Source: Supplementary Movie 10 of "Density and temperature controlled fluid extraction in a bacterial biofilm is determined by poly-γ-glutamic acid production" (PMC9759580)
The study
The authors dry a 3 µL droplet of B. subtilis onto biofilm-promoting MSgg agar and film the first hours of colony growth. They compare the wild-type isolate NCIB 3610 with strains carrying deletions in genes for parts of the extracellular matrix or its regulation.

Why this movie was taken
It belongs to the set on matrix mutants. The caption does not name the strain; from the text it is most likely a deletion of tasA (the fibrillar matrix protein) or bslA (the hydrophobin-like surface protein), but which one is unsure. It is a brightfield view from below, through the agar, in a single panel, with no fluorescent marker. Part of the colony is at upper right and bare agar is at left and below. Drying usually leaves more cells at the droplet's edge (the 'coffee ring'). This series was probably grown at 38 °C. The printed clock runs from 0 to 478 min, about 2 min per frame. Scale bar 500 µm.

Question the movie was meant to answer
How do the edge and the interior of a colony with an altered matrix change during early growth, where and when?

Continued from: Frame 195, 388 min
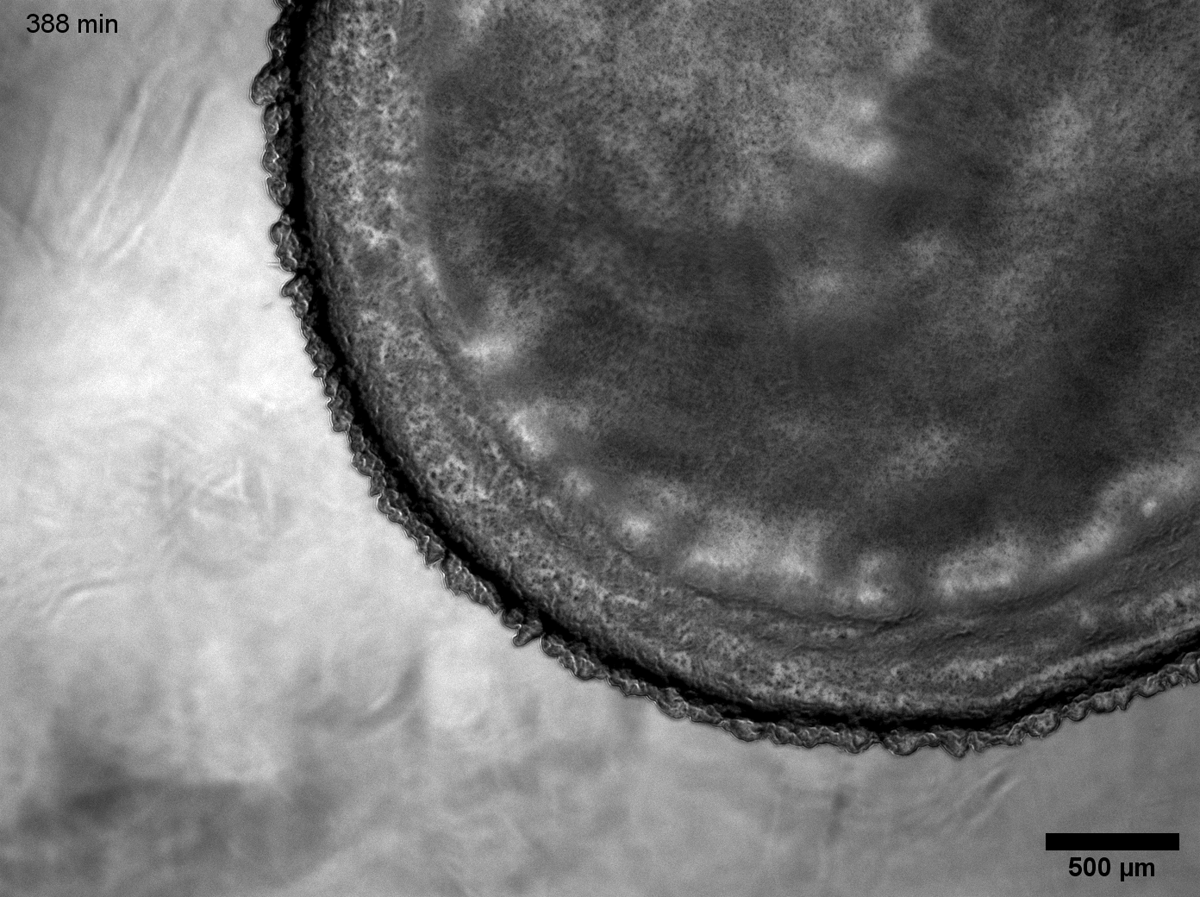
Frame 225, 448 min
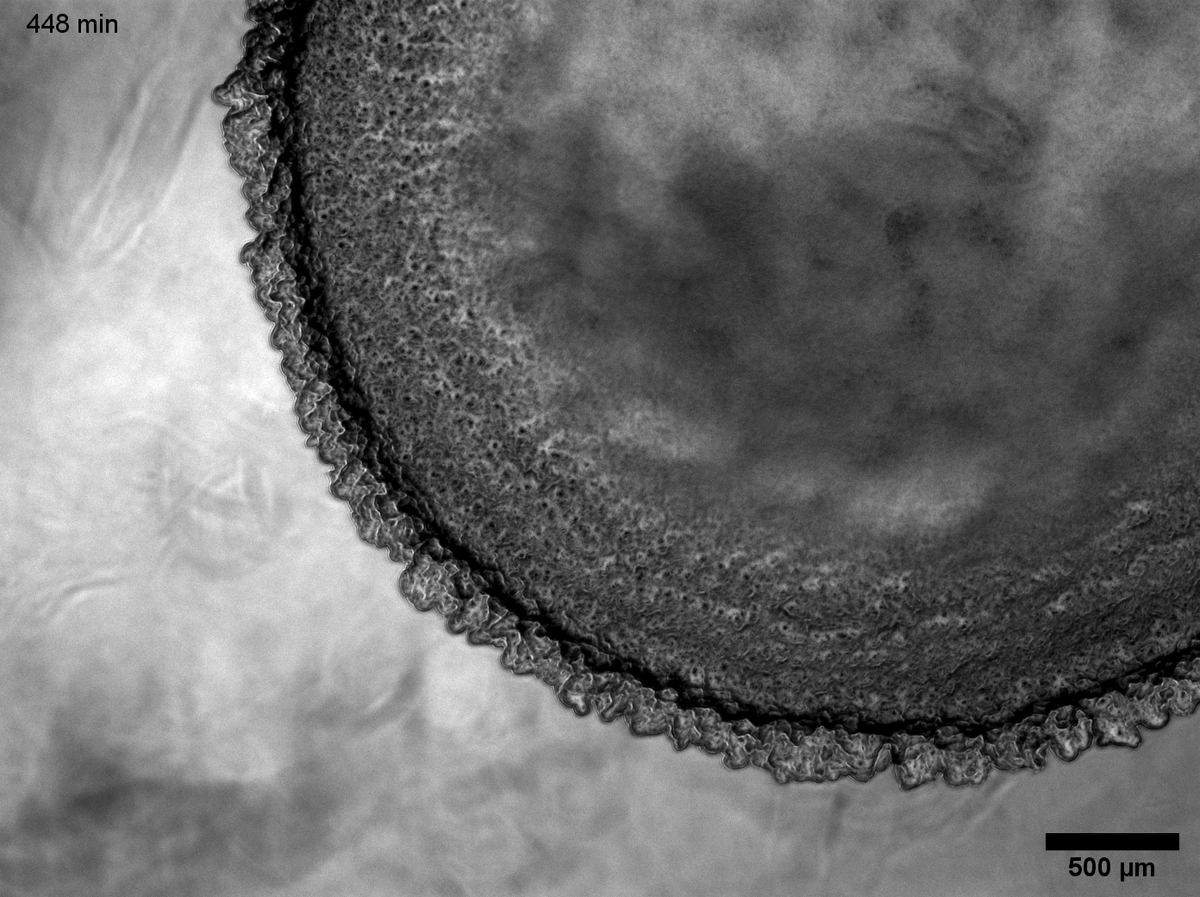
The colony now probably expands mainly through its cohesive outer fringe, as the former rim becomes a fixed, coarse-grained zone. The fringe gains roughly 100-140 µm of bare agar over the hour, at about 2 µm/min, half again as fast as before, and thickens into folded lobes. The dark inner edge hardly moves but turns ragged, so new ground is still won outside the old wet front. Dividing, crowded cell bundles that buckle as they push outward would explain both.

Behind that edge, pits or clumps with dark centres become sharper and denser, and the grainy zone widens inward from about 550 to nearly 750 µm, erasing the crease and bright spots. Many grains keep their places, so this is local restructuring, not flow. I previously had the rim merging into a fluid layer; instead it looks increasingly solid-like. In other *B. subtilis* biofilms exopolysaccharide turns fluid, poly-γ-glutamate-rich colonies into a gel, and expansion is reported to recover when it is made [PMC12934947]. A similar setting of the rim is possible here, but no matrix reporter shows it.

Further in, the fine speckle blurs after about 420 min into cloudy patches while the fringe stays sharp. A thickening, denser layer that scatters more light is likely, but wetting or motility remains possible. The strain's defect is still unclear.

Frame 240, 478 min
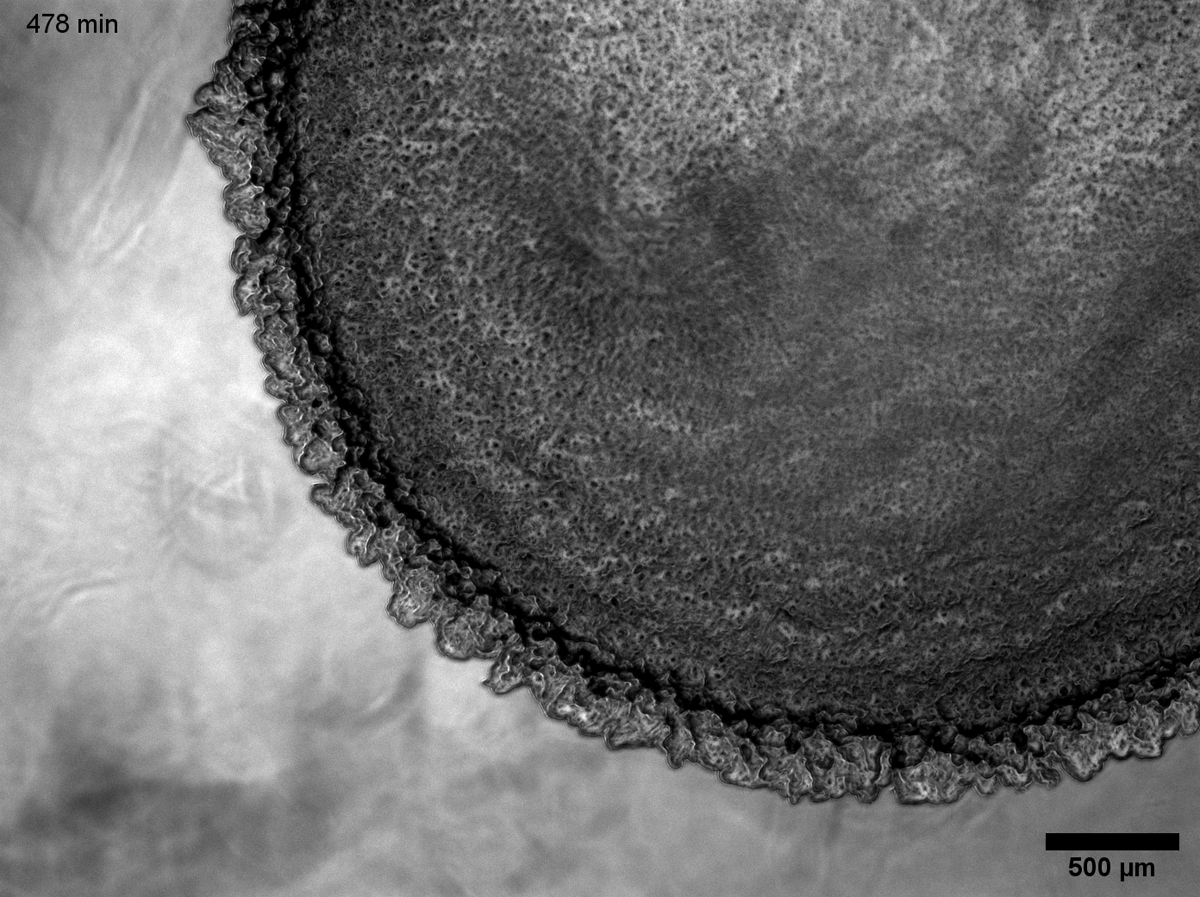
The interior is now probably changing from a smooth, wet layer into a cohesive, textured one, as the rim zone did earlier. Sharp grain appears from about 458 min in the part farthest from the rim while the rim's grainy zone extends inward, and by 478 min they meet across a finer, faintly striped middle. The fringe stays sharp throughout, so refocusing is unlikely. Cell chains may be bundling and buckling as remaining matrix accumulates or free liquid is taken up, though neither is resolved. Broad dark patches keep their places while an old fold fades, again favouring local restructuring over flow. I previously favoured thickening to explain the blur; its reversal instead suggests a transient wet or disordered state.

The fringe gains about 60-100 µm in 30 min, faster than before. Its inner part darkens into clumps and ring-like folds, and the old dark edge fragments, probably as crowded bundles stack and buckle. Whichever matrix component is missing, cohesion and spreading persist.

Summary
A *Bacillus subtilis* colony starts as a dried droplet, grows in place, then spreads. Known from other work, matrix joins cells, holds water and makes the surface repellent; this strain probably lacks TasA or BslA. The rim, seeded more densely, closed into a dark double belt by 120 min, while the interior filled locally. Between about 140 and 180 min, cell bundles at the edge pushed out as teeth. From about 190 min the rim rounded into a smooth, probably water-rich mound, which spread over the inner texture and absorbed most teeth by 300 min; meanwhile the front slowed from about 0.8 to 0.3 µm/min. The interior mesh coarsened into folds, then smoothed patchily from about 320 min, probably through wetting, perhaps with motility. By 388 min the mound had flattened, and a cohesive, lobed fringe led expansion beyond a nearly fixed old edge, reaching over 2 µm/min by the end. Grain then returned across the rim zone and interior by 478 min. Overall the front gained about 390 µm (360-440 µm around the rim), some 70% of it after 300 min.

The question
The movie answers this partly. It shows where and when things change: the rim thickens first (120 min), becomes a smooth mound (300 min), then gives way to an expanding lobed fringe (388 and 478 min). The interior goes from sparse clusters (0 min) through folds (300 min) and a smoothed layer (388 min) to renewed grain (478 min). It cannot say which steps are altered by the mutation, because there is no wild type, strain label or matrix reporter in it. Two companion movies (Supplementary Movies 1 and 11, strains not confirmed) repeat the order of teeth, smooth mound and lobed fringe, so that order alone does not mark a defect. Their interiors end much darker, but illumination and seeding differ too. The movie shows only that cohesion, early folding and spreading persist in this strain. Water movement, motility and height are inferred, and lasting wrinkles were not seen.

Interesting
1. The rim mound forms and flattens within about three hours, as interior folds disappear. Water may be drawn in osmotically at the rim, then spread or be taken up inward. A likely candidate is poly-γ-glutamate, which absorbs water and creates fluid regions in other *B. subtilis* biofilms [PMC12934947]. I am moderately sure of the shape change and unsure of the cause. Profilometry, a fluorescent water tracer, and mutants unable to make poly-γ-glutamate or exopolysaccharide would test this.

2. Expansion changes mode twice: teeth, slow smooth front, then faster lobes outside a stalled edge. The sequence and speeds are clear; a switch from wet spreading to growth-driven buckling of cell bundles is probable. Expansion that slows during poly-γ-glutamate production and recovers with exopolysaccharide is reported for isolate 3610 [PMC12934947]. Single-cell imaging at the front, timed reporters for both polymers, and a strain unable to form chains would test it.

3. The interior loses its texture, then regains grain from the rim inward and from the part farthest from the rim, while larger patches keep their places. This may be a transient wet, perhaps motile, state followed by renewed cohesion; I am unsure. In a companion movie filmed over seconds (Supplementary Movie 8, a different colony), material in the smooth rim moves quickly while the bundles behind it stay still, so fluid zones do occur in this system. Filming this strain at that speed, flagellin and matrix reporters, and a flagellum-less strain would distinguish motility from passive wetting.

